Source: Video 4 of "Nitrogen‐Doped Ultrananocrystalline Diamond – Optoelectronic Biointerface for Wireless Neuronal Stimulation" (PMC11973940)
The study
The authors build a wireless, light-driven electrode meant to turn light pulses into capacitive current, measure its photovoltage and photocurrent, and test it on explanted retinas from 3-month-old RCS rats, whose inherited retinal degeneration leaves no intrinsic light response.

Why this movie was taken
It is one of four stimulation protocols, combining short pulse trains with the higher of two intensities. The retina lies on oxygen-terminated NUNCD-Si, retinal ganglion cells (RGCs) facing up, at room temperature. RGCs are loaded with the calcium dye OGB-1 (green, brighter when calcium rises). Each train is five 50 ms pulses of 595 nm light at 4.3 mW/mm², given 12 times, 5 s apart, from an optical fibre about 350 µm to the side of the field. Single confocal view, 159 × 159 µm (about 0.62 µm per pixel), acquired at 7.8 Hz; no clock or stimulus mark is evident in the two frames seen. The file has 600 frames.

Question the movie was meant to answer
Does OGB-1 fluorescence in the RGCs change during the trial series, in which cells, and with what timing?

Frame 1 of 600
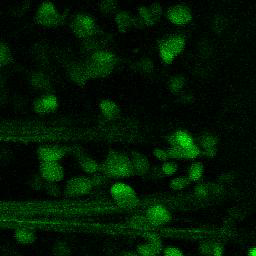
This is the output layer of a degenerated retina: dye-filled retinal ganglion cell (RGC) bodies, about 8 to 18 µm across, lie among axon bundles that run parallel across the lower half of the field. In a healthy retina, photoreceptors signal through bipolar cells to RGCs, whose axons gather in such bundles and carry spikes to the brain. In RCS rats, a Mertk defect stops the pigment epithelium from clearing shed outer segments, and the photoreceptors die; many RGCs survive, which makes them targets for a prosthesis.

The experiment asks whether light pulses on the diamond beneath the tissue can replace that lost drive. Capacitive current could depolarize RGCs directly, or act through surviving bipolar cells; voltage-gated calcium channels would then open and OGB-1 would brighten. Calcium usually outlasts a spike burst, so a train of 50 ms pulses may appear as one merged transient.

For now, the cells retain dye in smooth, rounded bodies, and the axons hold it as fine strands, suggesting largely intact membranes. Brightness differs between neighbours, but uneven loading, depth and resting calcium could all explain that, so one frame cannot identify active cells. It serves as a provisional reference, since no stimulus mark shows whether it precedes the first train.

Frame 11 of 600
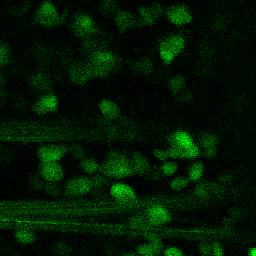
The RGCs hold steady calcium over this interval, a little over a second: no cell body brightens and stays bright, and the axon bundles keep their level too. The small differences between cells are no larger than the frame-to-frame flicker. The lower part of the bright cell beside the lower axon bundle is steadily dimmer than its upper part, as expected if the optical section cuts it at its edge, and it shows no loss of calcium.

Steady fluorescence does not mean silent cells. In other degenerated retinas, RGCs often fire spontaneously, and sparse or regular spiking could leave a nearly constant OGB-1 signal when calcium entry and extrusion balance. Single spikes may also be lost in this noise. What the movie does rule out is a large burst-driven calcium rise shared by these cells.

The cell-free gaps between bodies also stay dark. Light from the fibre should scatter into them, so probably no train has arrived yet and the cells are at their unstimulated baseline.

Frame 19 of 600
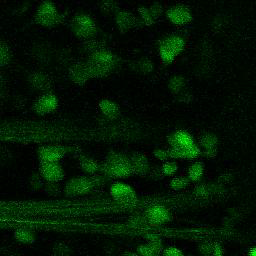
The RGCs still show no lasting calcium rise: neither single cell bodies nor groups of neighbours climb above the frame-to-frame flicker, and the axon bundles hold their level. In the bright RGC beside the lower bundle, the upper and lower parts each vary by only a few percent from frame to frame. That is noise, because calcium raised by a spike burst would usually decay over several frames.

The cells also keep their dye and outlines, so there is no sign of the dye loss or sustained calcium overload that membrane failure would cause. Resting calcium entry and extrusion are probably near balance, though sparse spikes could still be hidden.

The record so far spans about 2.4 s, less than one 5 s interval between trains, and no scattered light has crossed the dark gaps between cells. This quiet therefore precedes stimulation and says nothing yet about whether the diamond can drive these cells.

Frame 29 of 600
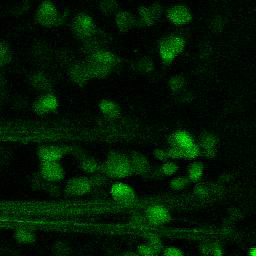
The RGCs remain at a steady calcium level: no cell body or axon bundle shows a rise that outlasts the frame-to-frame flicker, and the bright cell beside the lower bundle still only flickers along its dim edge.

The ranking of cells helps interpret their brightness. The same few RGCs have stayed brightest since the start, without fading, so they were probably not caught in the decay of a spike burst. Calcium clearance at room temperature is slow, but a large transient should have dimmed noticeably by now. Stable differences in dye loading, depth or resting calcium fit better, although steady firing could also hold a cell at a raised level. OGB-1 binds calcium tightly enough to glow at rest, so a bright cell need not be an active one.

The record covers at most about 3.7 s, still shorter than one interval between trains, so the absence of a response remains uninformative about the diamond.

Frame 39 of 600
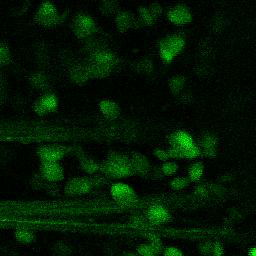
The RGCs again hold their calcium steady. No cell body, including the bright pair beside the lower axon bundle and the cluster above it, rises or declines beyond the flicker between frames, and the dim edge of the bright cell shows no trend.

The axon bundles also stay level, but that is weaker evidence of quiet. In other neurons, spikes travel along axons mainly on sodium and potassium currents and admit little calcium there, so passing spikes could leave the bundles unchanged. The cell bodies, where calcium channels open during bursts, are the more useful readout here, and they show no shared burst.

The record now spans about 4.9 s, and no scattered stimulus light has yet crossed the dark gaps between cells. This is therefore an unstimulated baseline rather than evidence of failed stimulation, and it shows that these RGCs do not fire large spontaneous bursts every few seconds.

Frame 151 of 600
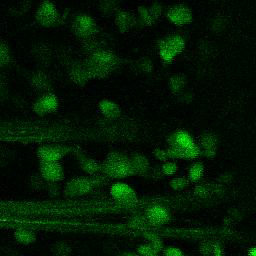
A subset of RGCs now responds to light: calcium jumps in about a dozen of roughly 40 cell bodies and decays over seconds, three times, from about 5.1, 10.1 and 15.1 s. Scattered stimulus light marks each train as five brief flashes through the dark gaps between cells, about 0.1 s apart. The calcium rise outlasts the flashes and is confined to certain cells, so it is not stray light.

The strongest responder is a small body below the bright cluster, about 10 µm across, which gains about 30%. The upper cell of the bright pair beside the lower bundle and the dim neighbour of the pair's lower cell also rise each time, as do a stacked pair of bodies between the two axon bundles. The bright cluster stays flat, so recruitment is selective, perhaps because excitability, synaptic input or dye saturation differs.

Spike bursts probably open voltage-gated calcium channels, and extrusion then lowers calcium over one to a few seconds. In the dim neighbour, the signal left about 1 s after onset falls from about 21% after the first train to 13% and 12% after the next two, suggesting adaptation or calcium that has not fully cleared. By frame 151 the cells are near baseline again.

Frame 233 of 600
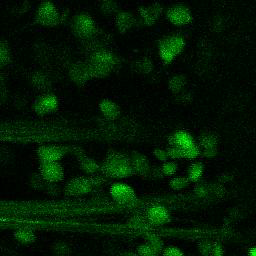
Two more trains, from about 20.1 and 25.0 s, each raise calcium again in about a dozen RGC bodies. The small cell below the bright cluster gains about 27%, the upper cell of the pair by the lower bundle roughly 10 to 15%, and the dim neighbour of the pair's lower cell rises too. The cluster itself stays flat. Between trains the responders return close to baseline.

The flashes also separate fast from slow cells, because the dark gaps between pulses are free of scattered light. The upper cell of the pair has already risen by the gap after the first pulse, within about 0.1 s. The small cell below the cluster follows by the second gap. The lower body of the stacked pair between the bundles shows nothing in the first two gaps and has risen only by the third. This cell probably needs several pulses to sum before it reaches threshold, whereas the fastest cell can respond to one. Direct depolarization or synaptic drive could each give such a range of delays.

The axon bundles show no rise that outlasts the flashes, which fits spikes admitting little calcium along axons.

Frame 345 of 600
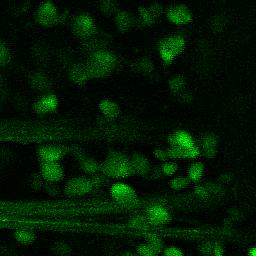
The same RGCs respond to three further trains, from about 30.0, 35.0 and 40.0 s. The small cell below the bright cluster rises by about 25% each time, so eight trains into the series its drive has barely weakened. The upper cell of the pair by the lower bundle and the dim neighbour of the pair's lower cell also follow every train, while the cluster remains flat.

A modest residue has built up in the two cells that recover slowly. Just before each train, the small cell and the dim neighbour sit about 6 to 9% above their unstimulated level relative to unresponsive neighbours. Clearance is therefore not quite complete in 5 s, or the resting calcium set point has shifted. Faster cells show little of this.

The stacked pair's lower body gives smaller transients now than in the first trains, perhaps through adaptation. The cell bodies and axon strands keep their size and place, so repeated calcium entry has caused no visible swelling or detachment.

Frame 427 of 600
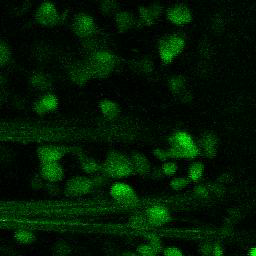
The responsive RGCs fire up again with two more trains, from about 44.9 and 49.9 s, and recover toward baseline by the end of this stretch. The small cell below the bright cluster gains about 24 to 25%, with the upper cell of the pair by the lower bundle about 10%. The faint cell next to the pair's lower member brightens with each train and fades over the next second or two, a real transient. The pair's lower member itself responds only weakly, and the cluster stays flat.

Cell size helps interpret who responds. In rat retina, roughly half the neurons in this layer are displaced amacrine cells, generally smaller than large RGCs. The two largest relative responses come from bodies only about 10 µm across, so either could be an amacrine cell whose calcium need not report output to the brain. Yet the upper cell of the pair is about 14 µm across and also responds, while two equally small bodies beside the best responder change little or not at all. Size alone therefore does not decide recruitment; cell type, excitability or synaptic input probably matters more.

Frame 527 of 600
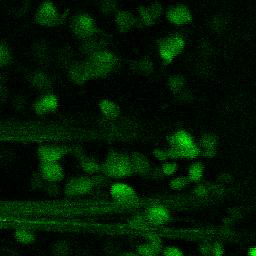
The RGCs that have followed the stimulus respond to two more trains, from about 54.9 and 59.9 s, and then settle when the flashes do not return. The small cell below the bright cluster gains about 24% and 28%, as large as at the start of the series, and the upper cell of the pair by the lower bundle and the dim neighbour of the pair's lower cell rise with it. The cluster stays flat throughout.

These responses show that the cells remain excitable after repeated stimulation: they can still admit calcium abruptly and clear it. In the small cell, the signal falls by half in about 1 s from its peak and is close to baseline a few seconds after the last train. The plateau it kept between trains also drains once stimulation stops, which supports incomplete clearance at 5 s spacing rather than damage.

OGB-1 binds calcium tightly, so the flat, bright cluster could be near dye saturation and hide a response. Its silence is therefore weaker evidence than the transients in the other cells.

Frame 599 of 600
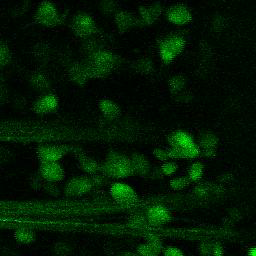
The RGCs are quiet at the end. No flashes cross the dark gaps between cells in this stretch, and no body shows a large abrupt rise followed by slow decay. The responders are back near rest: the small cell below the bright cluster stays level, about 3 to 4% above its unstimulated value relative to unresponsive neighbours. Its calcium machinery has largely cleared what it admitted.

The quiet without light is informative. If these cells were bursting spontaneously every few seconds, transients should continue now. They do not, so the earlier rises were tied to the trains. The one possible exception is a lift of about 6% lasting three frames in the upper cell of the pair by the lower bundle, near 72.5 s. It may be a small spontaneous event, but it is close to the noise.

The bodies remain rounded and dye-filled, and their overall level has not fallen. There is no sign of gross membrane damage or of bleaching strong enough to hide calcium changes. What the cells alone cannot show is how the light acted, through current from the diamond or through another light-sensitive route.

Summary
Calcium rises in a subset of cells with every light train. Scattered stimulus light marks 12 trains, each five flashes of about 50 ms at 10 Hz, starting near frame 41 (5.1 s) and ending with one at frame 468 (59.9 s). They recur every 38.8 frames, which is 5 s at 7.8 Hz; all 600 frames are distinct, so the file spans about 77 s. Before the first train and after the last, the cells are quiet.

The strongest responder is a small body below the bright cluster, about 10 µm across: it gains about 30% and falls by half in about 1 s from its peak (time constant about 1.5 s), presumably as pumps and exchangers clear calcium. The upper cell of the pair by the lower axon bundle (about 19%), the dim neighbour of the pair's lower cell (about 28%) and a stacked pair between the bundles also respond to all 12. Spike bursts opening calcium channels are the likely cause, although the movie does not report voltage.

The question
Largely answered. OGB-1 fluorescence rises in about 20 of some 40 outlined bodies in most trains, and in eight of them in all 12. The bright cluster and several other bodies stay flat, apart from brief scattered light, so neither stray light nor a shared focus shift explains the slow transients. The axon bundles show no lasting rise.

Timing can be read against the flashes. The upper cell of the pair rises within about 0.1 s, during or just after the first pulse. The small cell below the cluster follows within 0.1 to 0.2 s. The lower stacked cell usually waits until about 0.25 s, or the third pulse. Signals peak about 0.3 to 0.5 s after onset and are near baseline before the next train.

The companion movies show the same field under the other protocols. With dimmer light, the upper cell of the pair still follows every train. The small cell gives only one clear response to dim unbroken pulses of about 0.5 s, and none to dim trains. That dependence on intensity ties its responses to the light. None of the four movies removes the diamond, so they cannot show that its current, rather than another light-sensitive route, is the cause.

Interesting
1. Recruitment by threshold and summation. Cells differ in the intensity they need and in how many pulses pass before they rise, which suggests that excitability or synaptic input sets recruitment. Bright pulse trains drive the small cell about twice as strongly as one unbroken bright pulse (about 20% against 9% a second after onset), although they deliver half the light time; each pulse edge may give capacitive current a new chance to depolarize cells. Fairly sure of the difference, less of the cause, because protocol order may matter. Test: vary pulse number and edges, with synaptic blockers, and identify cells with RBPMS.

2. Reliability with a small residue. Eight cells respond to every train, and the small cell does not fatigue. It and the dim neighbour sit about 6 to 9% high between later trains, relative to unresponsive cells. In the small cell this partly drains after the last train; in the dim neighbour more of it persists. Fairly sure. Test: vary the interval between trains.

3. Melanopsin is an unlikely direct driver. In degenerate mouse retina, melanopsin-driven firing begins after a median of 1.2 s and lasts tens of seconds (PMC7147324); these cells rise in 0.1 to 0.3 s and recover in seconds. Fairly sure, but residual photoreceptors are not excluded. Test: the same light on glass.

4. Uneven decay within the small cell. Its rim falls sooner than its core, which peaks later and stays high longer. Thin cytoplasm beside the membrane may clear quickly, while calcium lingers in the nucleus. Tentative, because nuclear and cytoplasmic signals decayed alike in hippocampal neurons (PMC1950097). Test: fast line scans with a nuclear stain.

